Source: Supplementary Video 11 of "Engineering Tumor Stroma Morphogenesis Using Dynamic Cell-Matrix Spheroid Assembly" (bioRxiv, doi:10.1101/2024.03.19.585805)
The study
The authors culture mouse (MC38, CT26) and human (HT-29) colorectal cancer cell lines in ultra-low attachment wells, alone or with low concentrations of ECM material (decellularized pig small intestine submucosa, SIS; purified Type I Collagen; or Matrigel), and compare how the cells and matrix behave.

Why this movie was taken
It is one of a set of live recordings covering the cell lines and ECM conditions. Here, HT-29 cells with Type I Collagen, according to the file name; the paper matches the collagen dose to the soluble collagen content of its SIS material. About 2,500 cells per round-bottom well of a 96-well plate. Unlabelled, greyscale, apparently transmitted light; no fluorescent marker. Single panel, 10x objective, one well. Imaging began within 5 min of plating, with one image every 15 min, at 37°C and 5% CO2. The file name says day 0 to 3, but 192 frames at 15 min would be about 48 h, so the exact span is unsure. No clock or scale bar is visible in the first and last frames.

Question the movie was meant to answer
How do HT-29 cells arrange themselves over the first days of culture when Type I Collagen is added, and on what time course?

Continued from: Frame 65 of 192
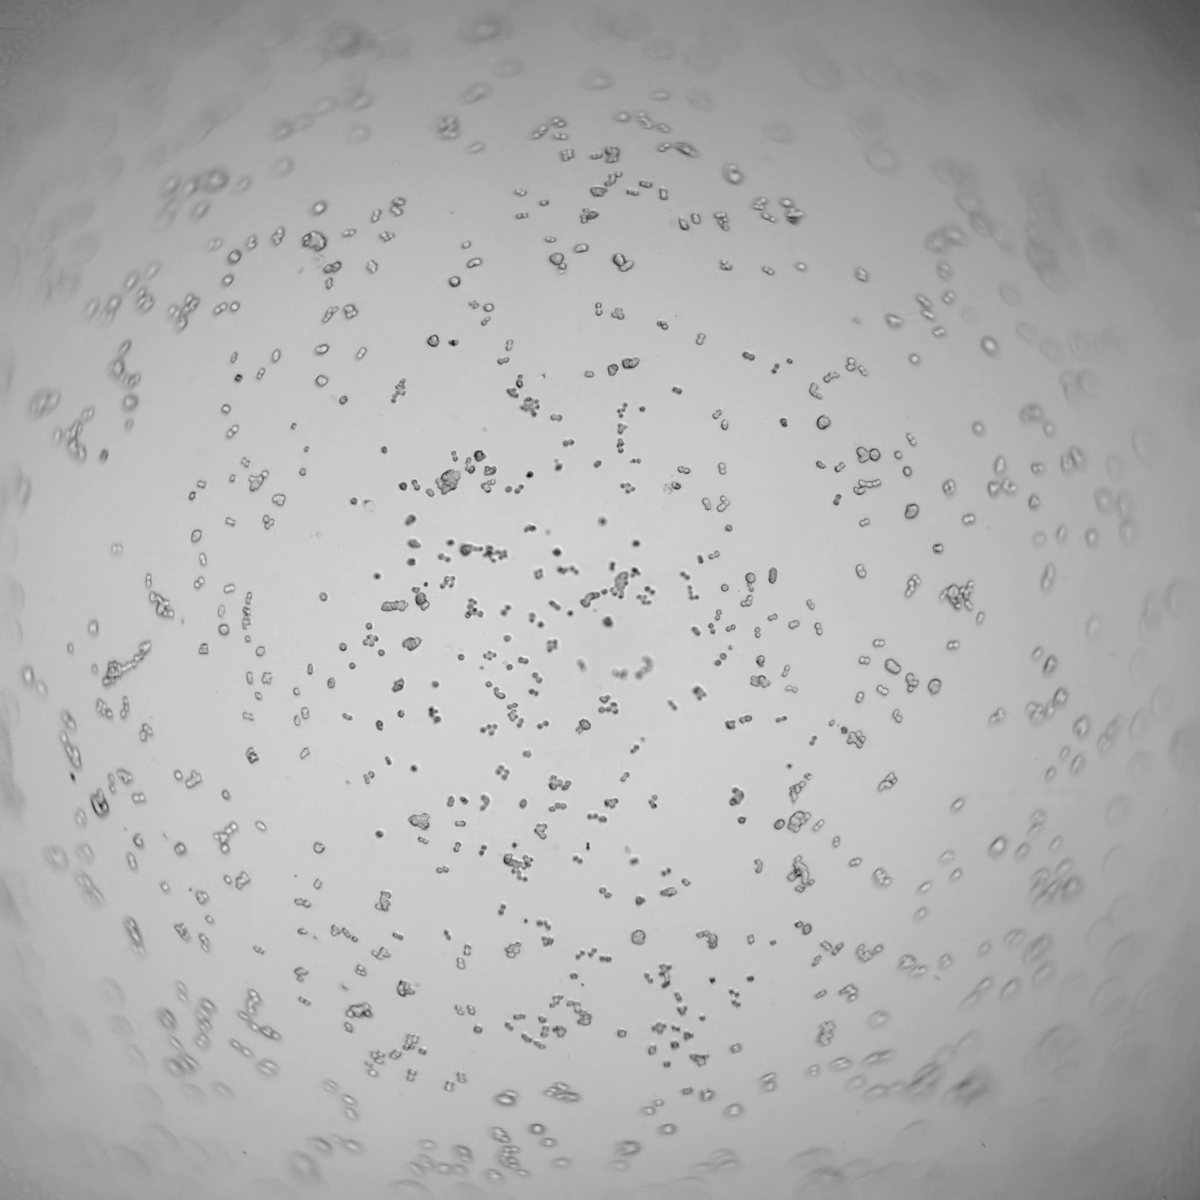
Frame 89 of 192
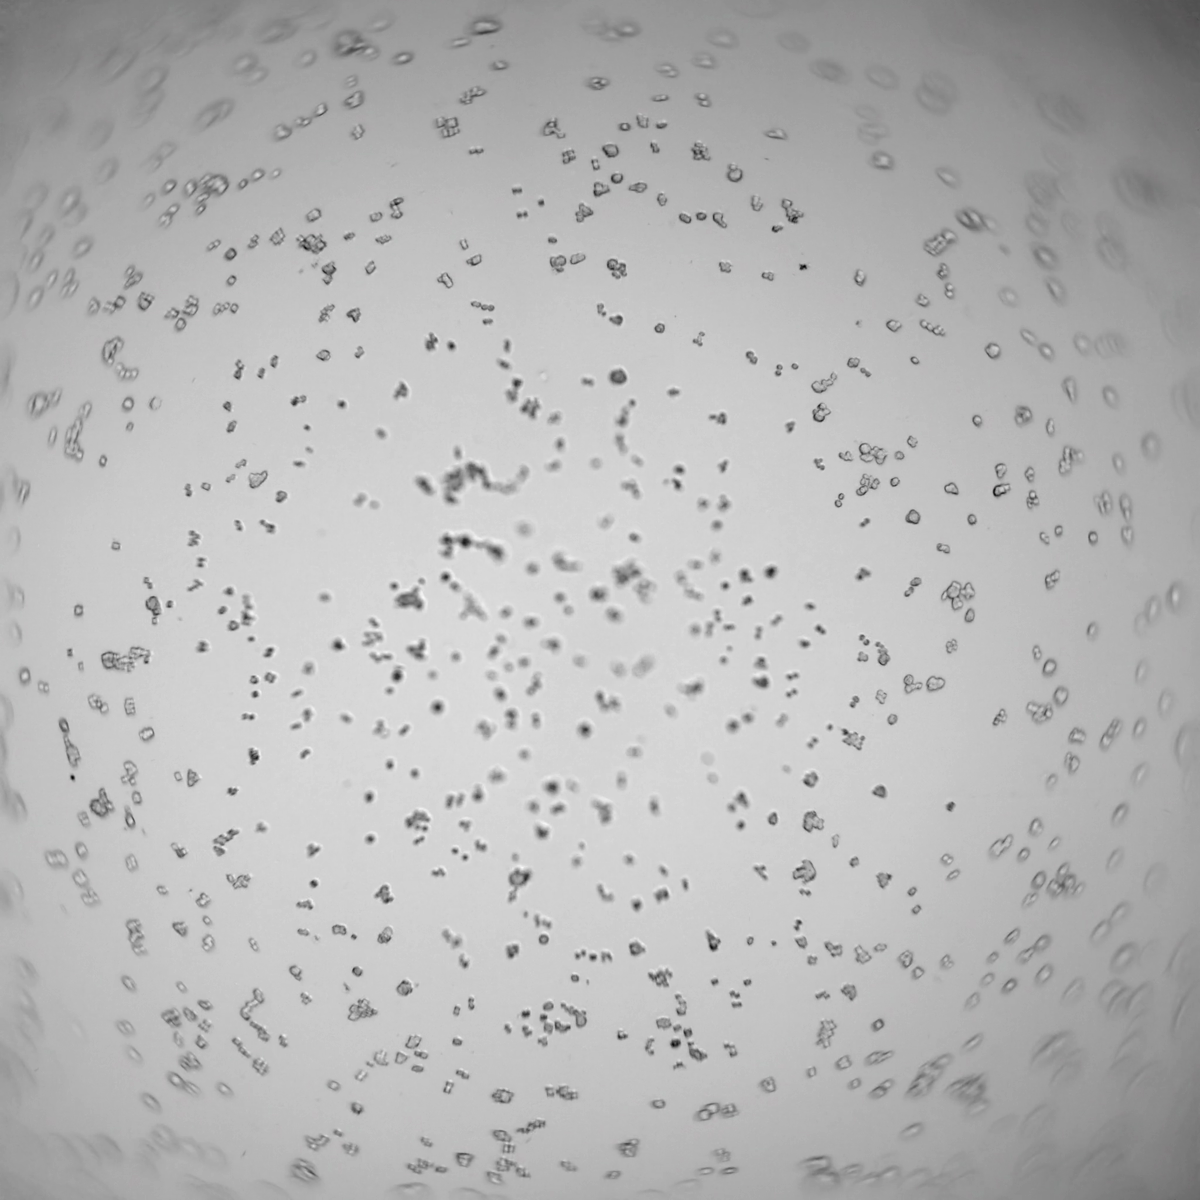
Between about 16 and 22 hours, the HT-29 cells enlarge their small clusters by a second round of division and by joining near neighbours, not by gathering at the bowl's base. Several isolated pairs that had themselves come from single cells become groups of three or four with no other cell nearby, so growth in place is clear. At 15 minutes per frame, the first daughters divide again after only some 10-13 hours.

The mass above the centre gains a neighbouring clump, and a curved string of small cells lines up beside it; in focus at about 20 hours, the body itself is still compact. The former knot nearby remains a row. Compaction also proves uneven: a chain on the wall shortens and thickens, while a smooth round clump higher on the bowl becomes lumpy, with its members distinct again. Dividing cells that round up and bulge out could produce this, or actomyosin tightening may still be reversible.

Clusters keep broadly the same spacing, so a well-wide collagen contraction remains unsupported. The central cells were sharp and intact around 20 hours, before the focal plane rose, so their present darkness does not indicate death.

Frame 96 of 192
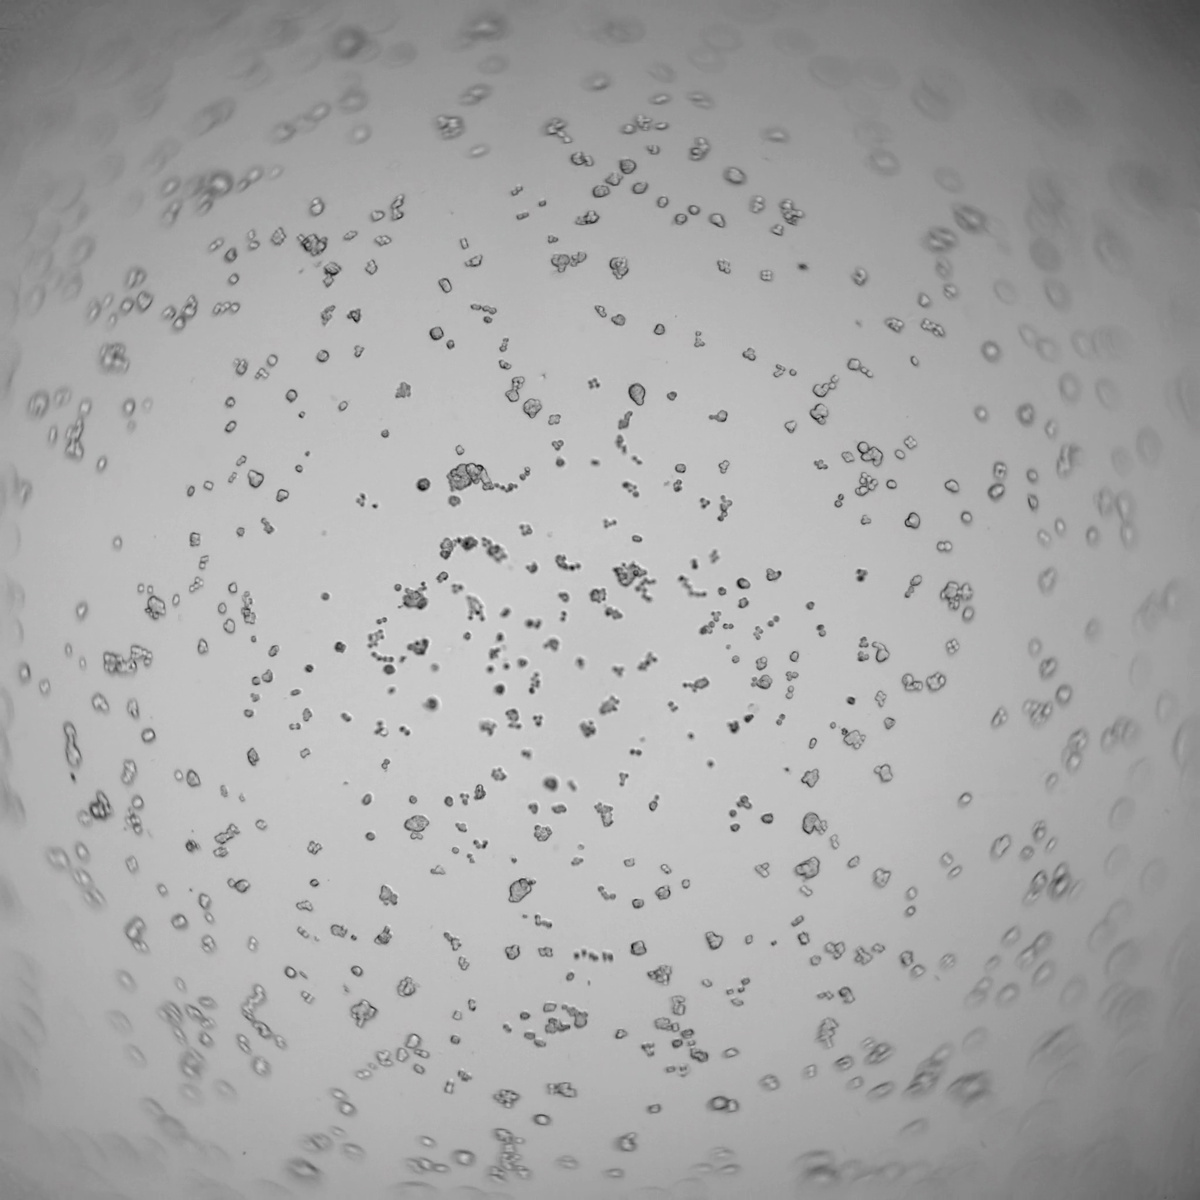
The HT-29 cells are still compacting cluster by cluster at nearly 24 hours, and the split between rounded-up aggregates and cells that merely touch is now clear. An irregular clump midway between the bowl's base and its lower edge has become larger-looking, oval and smooth-edged, and another beside it is also rounder, consistent with E-cadherin junctions and actomyosin cortex sharing tension around each group.

With the base back in focus, the mass above the centre is a fused body trailing a string of small, separate round cells. The former knot also remains an arc, and another row lower down keeps its beaded form. Such cells may be weakly adhesive or stressed, or perhaps tethered by invisible collagen fibrils.

Clusters largely keep their spacing, so there is still no well-wide collagen contraction. A few dark, blurred cells beside sharp neighbours probably sit at other heights; death cannot be judged from that.

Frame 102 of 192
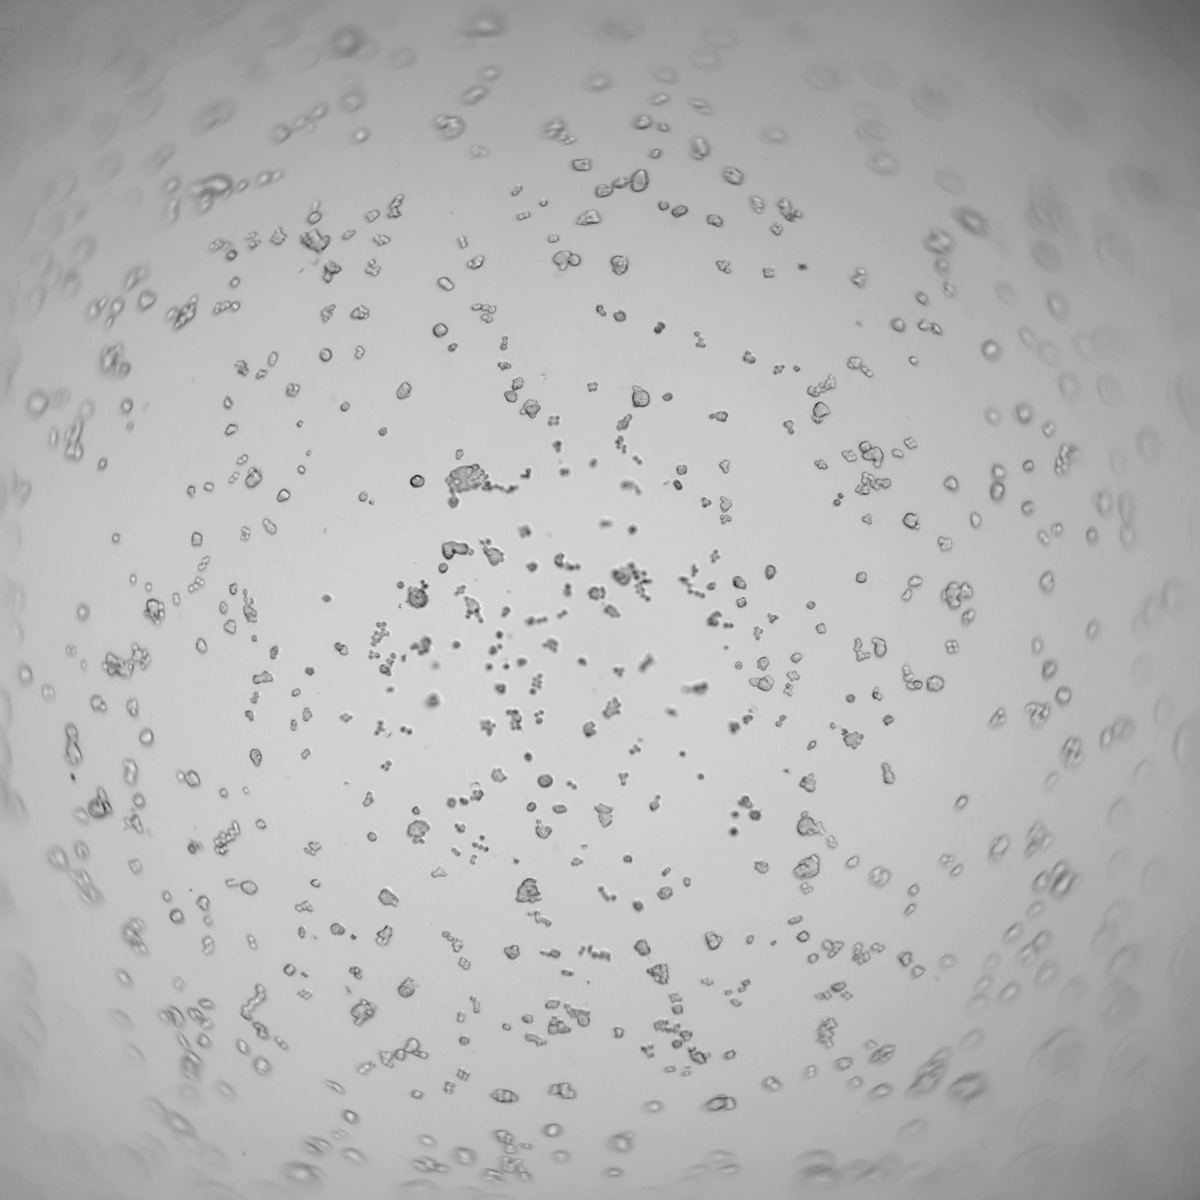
Compaction now works inside individual clusters, and it can break a chain as well as consolidate it. By just over 25 hours, the arc that was once the knot has parted into two pieces: one end condenses into a bent, smooth-edged body and the other into a compact oval, with a gap where they had been linked. Each half has probably tightened around its own E-cadherin junctions until actomyosin tension exceeded the weak contact between them.

The mass above the centre fills out into a smoother body over the same interval, while the small round cells of its tail still do not merge into it. On the upper wall, two groups of neighbours also join into larger bodies. The clump lower in the bowl that looked oval and smooth has become irregular again, so its rounding was not stable; rearrangement, turning or division could explain this.

Most clusters hold their positions, so tension is still not gathering the population, whether or not invisible collagen restrains it.

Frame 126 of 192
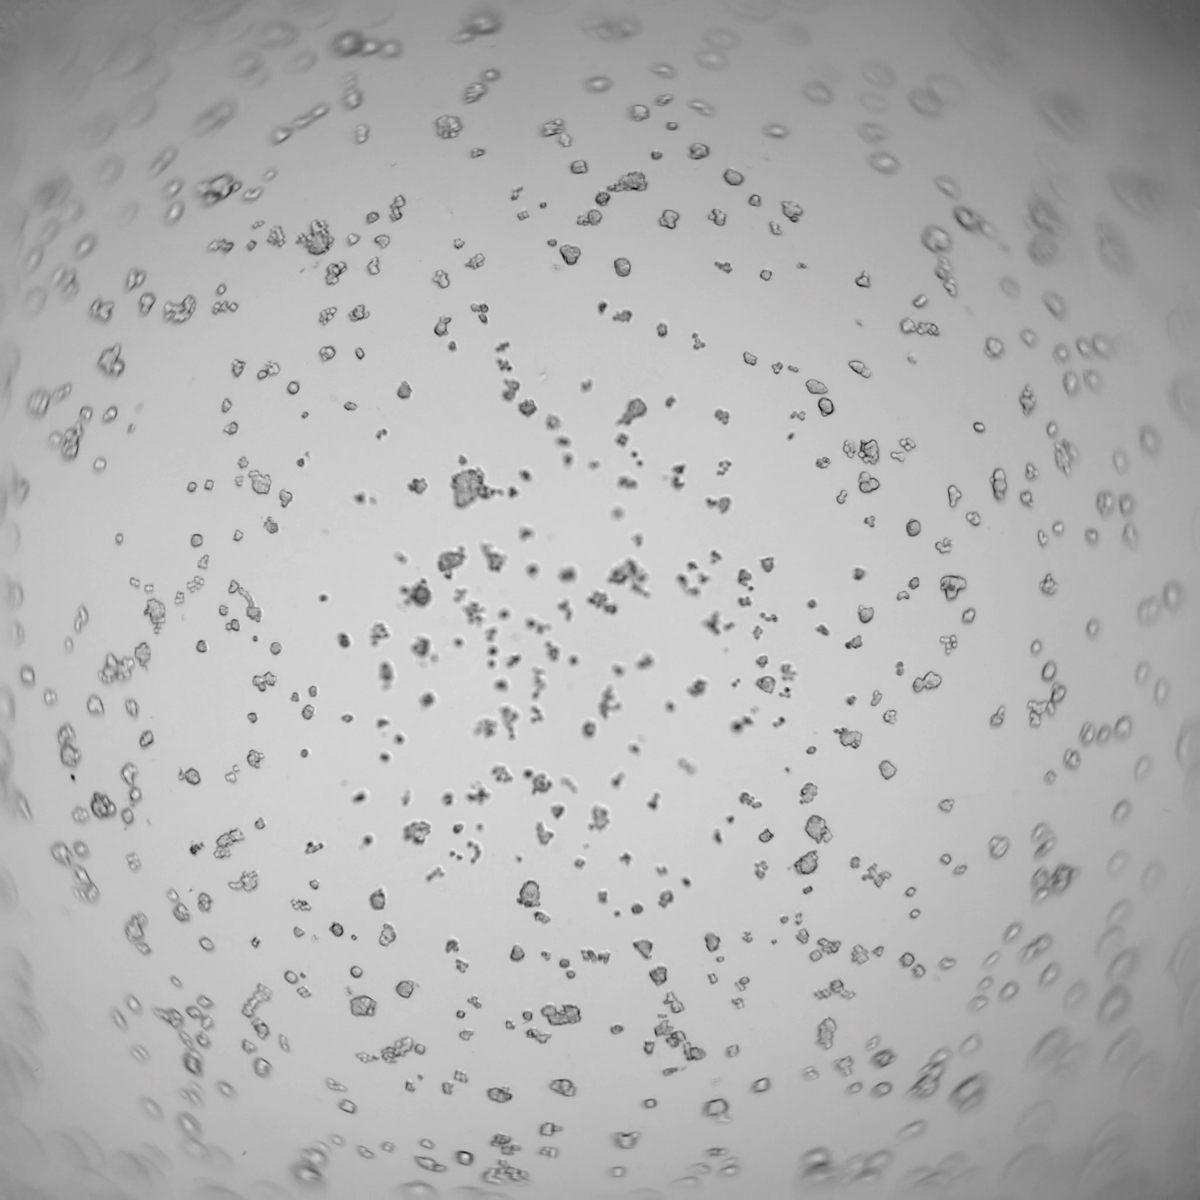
The HT-29 cells keep consolidating into many small aggregates up to about 31 hours, with compaction and renewed loosening happening side by side. The bent half of the former arc draws into a lumpy oval within about the first hour, then largely holds that form, as expected if actomyosin tension shortens a body already joined by E-cadherin. The mass above the centre becomes deeper and blockier, and its tail shortens. Some of those small cells may therefore be joining after all, although a few still sit outside. Two adjoining clumps low in the bowl also fuse into one broad body.

Several smooth, round bodies change the other way: one beside the mass becomes lumpy, and another up-slope grows elongated as it meets a small neighbour. Division continues in isolated bodies: one lone round body becomes a pair by about 28 hours, and a group of three or so gains a further cell with no neighbour nearby. Dividing cells that bulge out are therefore a likely cause of some roughening, alongside rearrangement and new attachment.

Clusters still keep their broad spacing, so neither the slope nor collagen is visibly gathering them into one spheroid. The base has blurred again, so its merging outlines are not evidence of compaction.

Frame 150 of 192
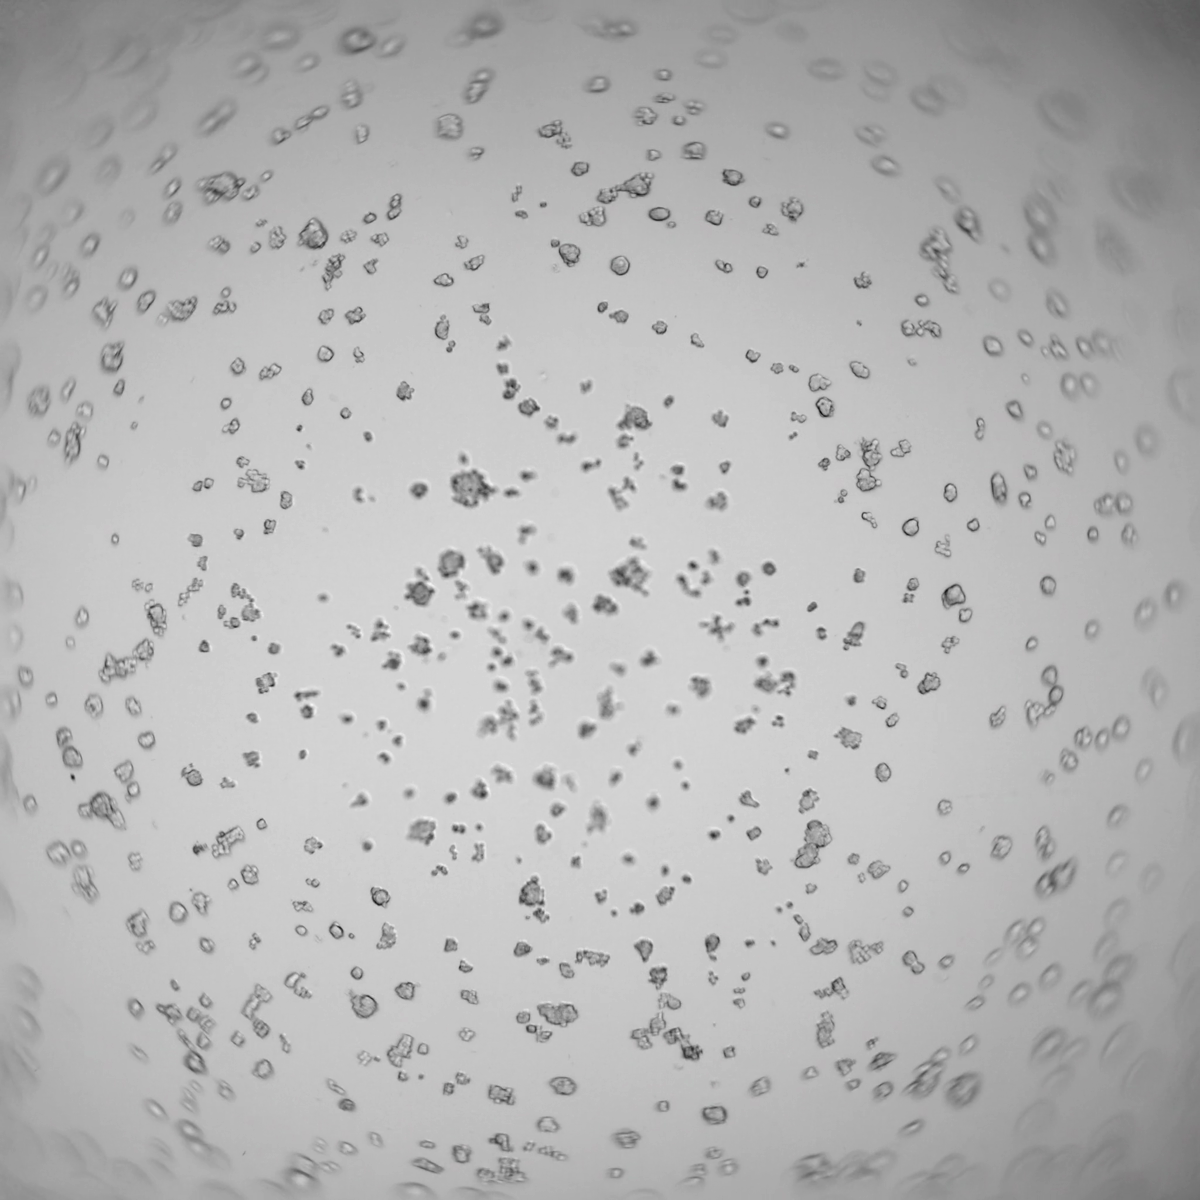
Between about 31 and 37 hours, the HT-29 aggregates keep joining as neighbours, but turning a joined pair into one rounded body is much slower than making contact. Two compact clumps below and to one side of the bowl's base meet by about 33 hours and stay together, yet four hours later they still form a two-lobed body. E-cadherin probably holds the interface while tightly packed cells on either side rearrange too slowly for cortical tension to erase the waist. Two small groups beside the base also link late in the interval.

Compaction continues inside other aggregates: a knobbly clump high on one wall becomes smoother and more compact, and the blocky mass above the centre becomes rounder, though its edge stays bumpy and a few tail cells remain outside. Many singles and loose strings persist.

Most clusters hold their spacing, so these mergers reflect local encounters, with no visible well-wide collagen contraction. Growth helps bring neighbours into contact: an isolated smooth oval becomes three-lobed by about 36 hours with no cell arriving, most simply by division, and the area covered by cells rises about a tenth while the number of separate bodies falls.

